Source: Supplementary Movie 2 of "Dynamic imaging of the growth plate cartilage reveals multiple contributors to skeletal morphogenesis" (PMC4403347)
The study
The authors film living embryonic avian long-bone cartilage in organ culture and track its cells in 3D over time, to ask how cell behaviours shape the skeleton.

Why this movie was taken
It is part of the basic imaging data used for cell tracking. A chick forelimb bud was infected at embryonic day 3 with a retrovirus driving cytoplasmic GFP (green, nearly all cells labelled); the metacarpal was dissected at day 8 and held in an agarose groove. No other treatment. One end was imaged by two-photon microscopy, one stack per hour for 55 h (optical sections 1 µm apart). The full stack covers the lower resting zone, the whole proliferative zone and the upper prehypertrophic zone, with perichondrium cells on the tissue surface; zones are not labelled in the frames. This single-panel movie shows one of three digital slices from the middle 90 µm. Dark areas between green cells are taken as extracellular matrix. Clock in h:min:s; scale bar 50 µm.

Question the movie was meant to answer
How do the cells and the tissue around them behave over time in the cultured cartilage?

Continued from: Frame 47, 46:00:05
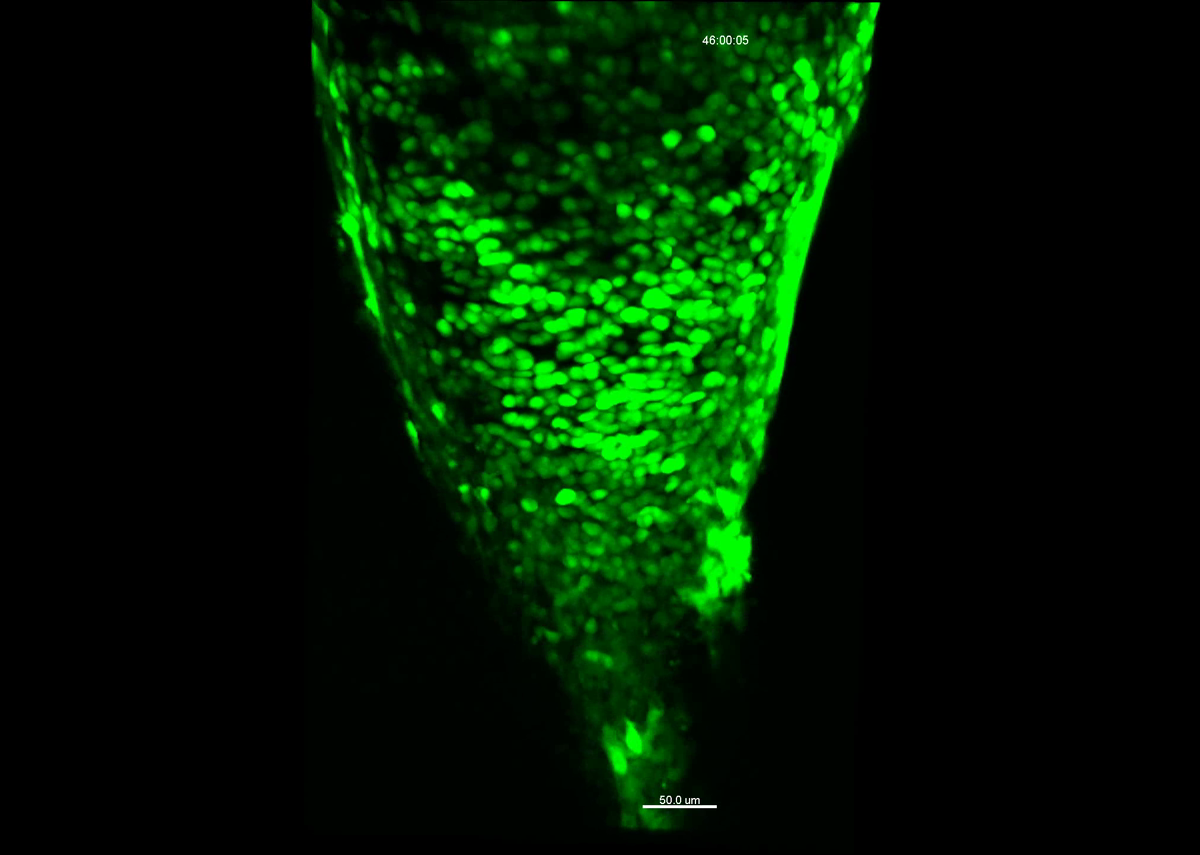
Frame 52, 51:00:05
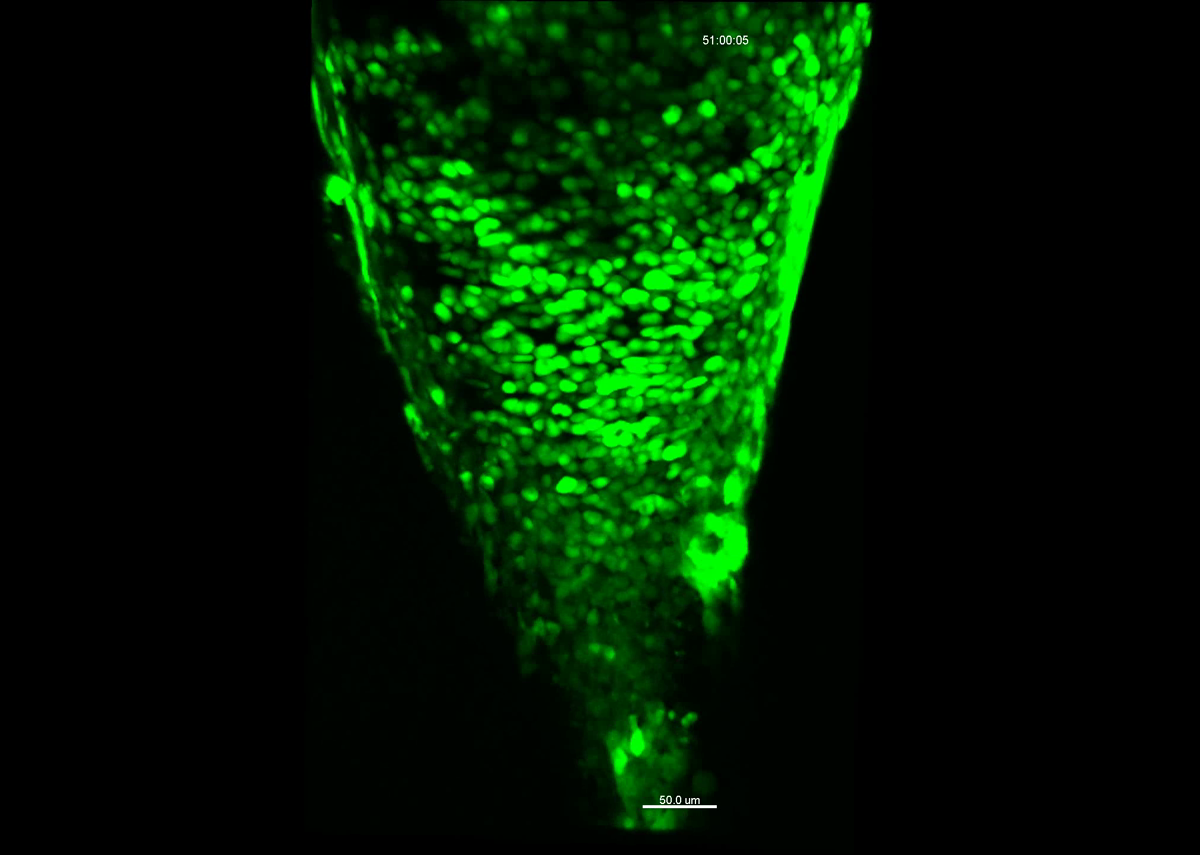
The cartilage core keeps lengthening, perhaps a little faster. Recognisable flat chondrocytes separate by about 3% along the axis in five hours (roughly 4–5 µm over 135 µm), and the stretch toward the rounder cells grows similarly. Side-by-side spacing stays within about 1%, and neighbours and layers hold. The slowing at 21–35 h therefore was not a lasting decline in growth capacity, although its cause remains unknown. A rounder chondrocyte beside a bright pair toward the broad end divides at about 50 h: the companion movie of this explant marks the split, and here the dim cell is starting to show two halves, lying side by side across the bone.

The jagged flank group rearranges again: its core-facing side opens by about 47–48 h, then closes by 50 h into a ring around a space about 12 µm wide. Motile cells are probably joining around matrix or an unlabelled cell, though the slice may be cutting a cup-shaped cluster.

On the opposite flank, a surface cell rounds up and bulges outward by about 48 h, moving slightly farther than adjacent tissue. It may be loosening its attachment; no daughter cells follow. At the tip, small round bodies appear late near a former process, possibly fragments of a dying or detaching cell.

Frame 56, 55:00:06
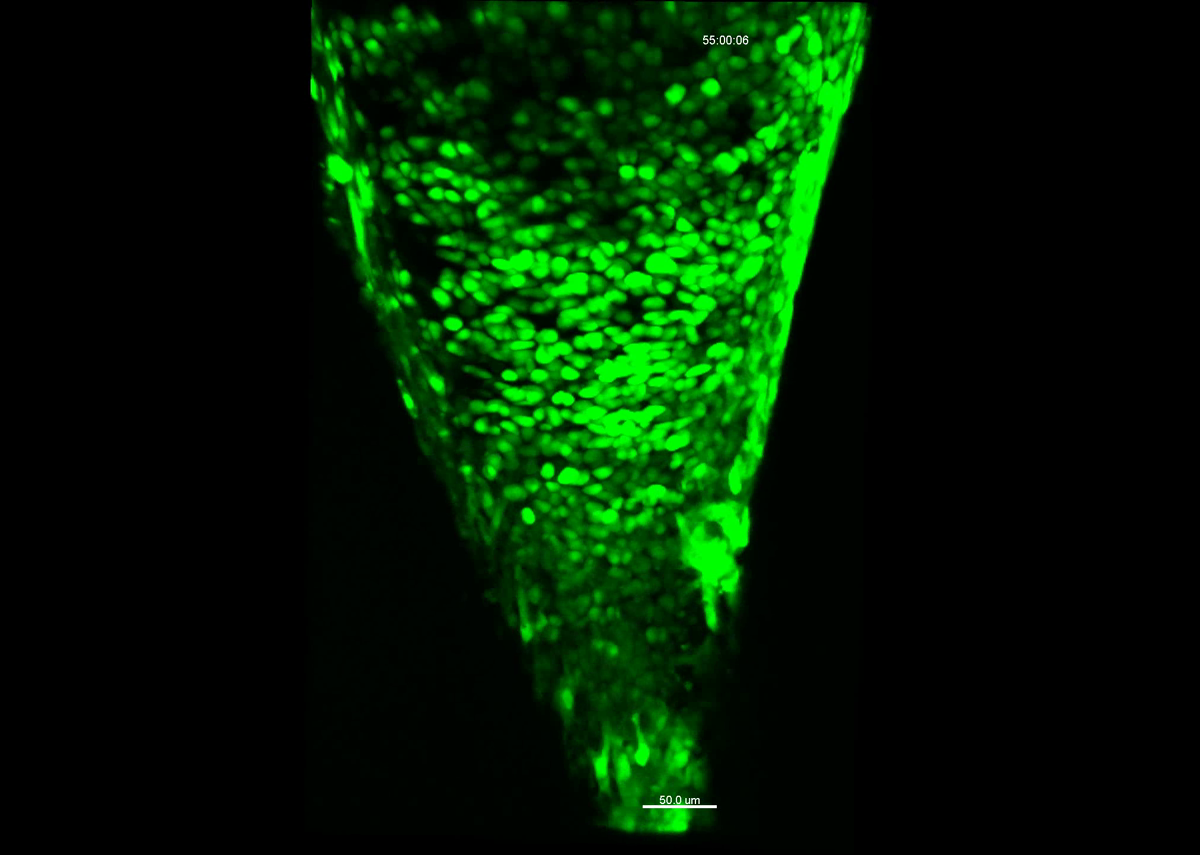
The cartilage core is lengthening fast again as the movie ends. Flat chondrocytes separate by roughly 4 µm over 115 µm (3–4%) in four hours, about the hourly pace of 7–14 h but still well below that of the first seven hours, while side-by-side spacing grows by about 1%. Neighbours and layers persist, including the round pairs near the broad end, so matrix addition or cell enlargement, not migration, probably still drives growth. The dim rounder chondrocyte that split at about 50 h now shows a clear cleft between two side-by-side daughters. Two bright rounded chondrocytes appear toward the narrow end, about 30 µm apart, more likely entering the slice than newly divided sisters.

The flank group keeps its ring to the end, although the rim facing the broad end is thinner and dimmer than at 51 h. A strand toward the narrow end, only faint at 51 h, becomes bright and solid. Its tip holds its place while nearby tissue slides about 5 µm toward the broad end, so it is probably a process filling out or turning into the slice more than one newly extended.

On the opposite flank, the bulging surface cell lies flatter by 55 h; the loosening I suggested was not sustained. Slender cells emerge along the lower flank and tip, mostly after 53 h, and one teardrop cell grows a thin process. Perichondrial crawling is probable, though tissue shifting through the slice may add cells.

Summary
Growth plate cartilage lengthens a bone as chondrocytes divide, enlarge and secrete hydrated matrix within a perichondrial sleeve. Here flat chondrocytes form transverse layers between rounder, probably resting and prehypertrophic, cells. GFP outlines cells without reporting their activity.

The flat-cell region and adjoining narrow end lengthened from about 180 to 236 µm (31%) in 55 h, and the flat layers alone by about 40%. Growth was fastest in the first 14 h (6–7% per 7 h), slowed from about 12 h, fell to about 1% per 7 h at 21–35 h, then recovered gradually to about 3% in the last four hours. The tissue also widened by roughly 10%, mostly in the first 14 h; after that growth was almost purely lengthwise. Chondrocytes largely kept their neighbours, so they were probably carried apart by matrix addition, cell enlargement or both.

Division went on throughout the slow phase. The companion movie of this explant marks eight chondrocytes splitting between 15 and 50 h, each across the growth axis; only some can be made out in this slice.

Surface cells behaved differently. A jagged group, probably perichondrial or fibroblast-like, appeared on one flank at 23–26 h and repeatedly extended and retracted. It closed into a ring at about 50 h that lasted to the end. Spindle cells at the tip also changed shape.

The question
The movie answers it partly. It shows clearly that chondrocytes separate lengthwise while staying in their layers: compare bright flat cells at 0, 14, 35, 46 and 55 h. Dark matrix takes a larger share near the resting border in the first 7 h, which fits matrix expansion. Among the flat cells that share hardly changes although they move apart, so matrix, cell size and cell number probably grow together; matrix is unlabelled, dim cells could hide in the gaps, and the measure would miss a small change. Surface cells are more motile, as the flank group shows at 35, 46 and 55 h.

Cytoplasmic GFP in one slice hardly resolves division. It cannot show cell volume or follow cells changing depth, so the shares of division, enlargement and matrix remain unresolved. The full stack and 3D tracks are needed.

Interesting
1. Lengthening slows at 21–35 h, then recovers, while widening stops early. This could reflect adaptation to culture or a temporary mechanical constraint. I am fairly sure of the pattern, not of the cause. Track 3D strain in replicate explants while changing medium supply or agarose confinement, with labelled matrix synthesis.

2. The flank group gathers, spreads and forms a ring near the narrow end. It could be a wound response to dissection, or perichondrial remodelling. I am fairly confident the cells are motile but unsure of their identity. Reconstruct the group in 3D, label perichondrium and macrophages separately, and inhibit actin or Rho kinase.

3. Sister chondrocytes do not stack. All eight marked pairs still lie within about 30° of transverse at 55 h, the oldest 40 h after splitting. In other chick metacarpals some sisters pivot around each other into columns (PMC5634781), while in mouse embryos most clones rotate incompletely (PMC11509684). Pivoting may be slow or rare here, or hidden by viewing in projection. I am confident that the pairs persist side by side in this view. Sparse multicolour clones with a nuclear marker, imaged in 3D for longer, would test this.

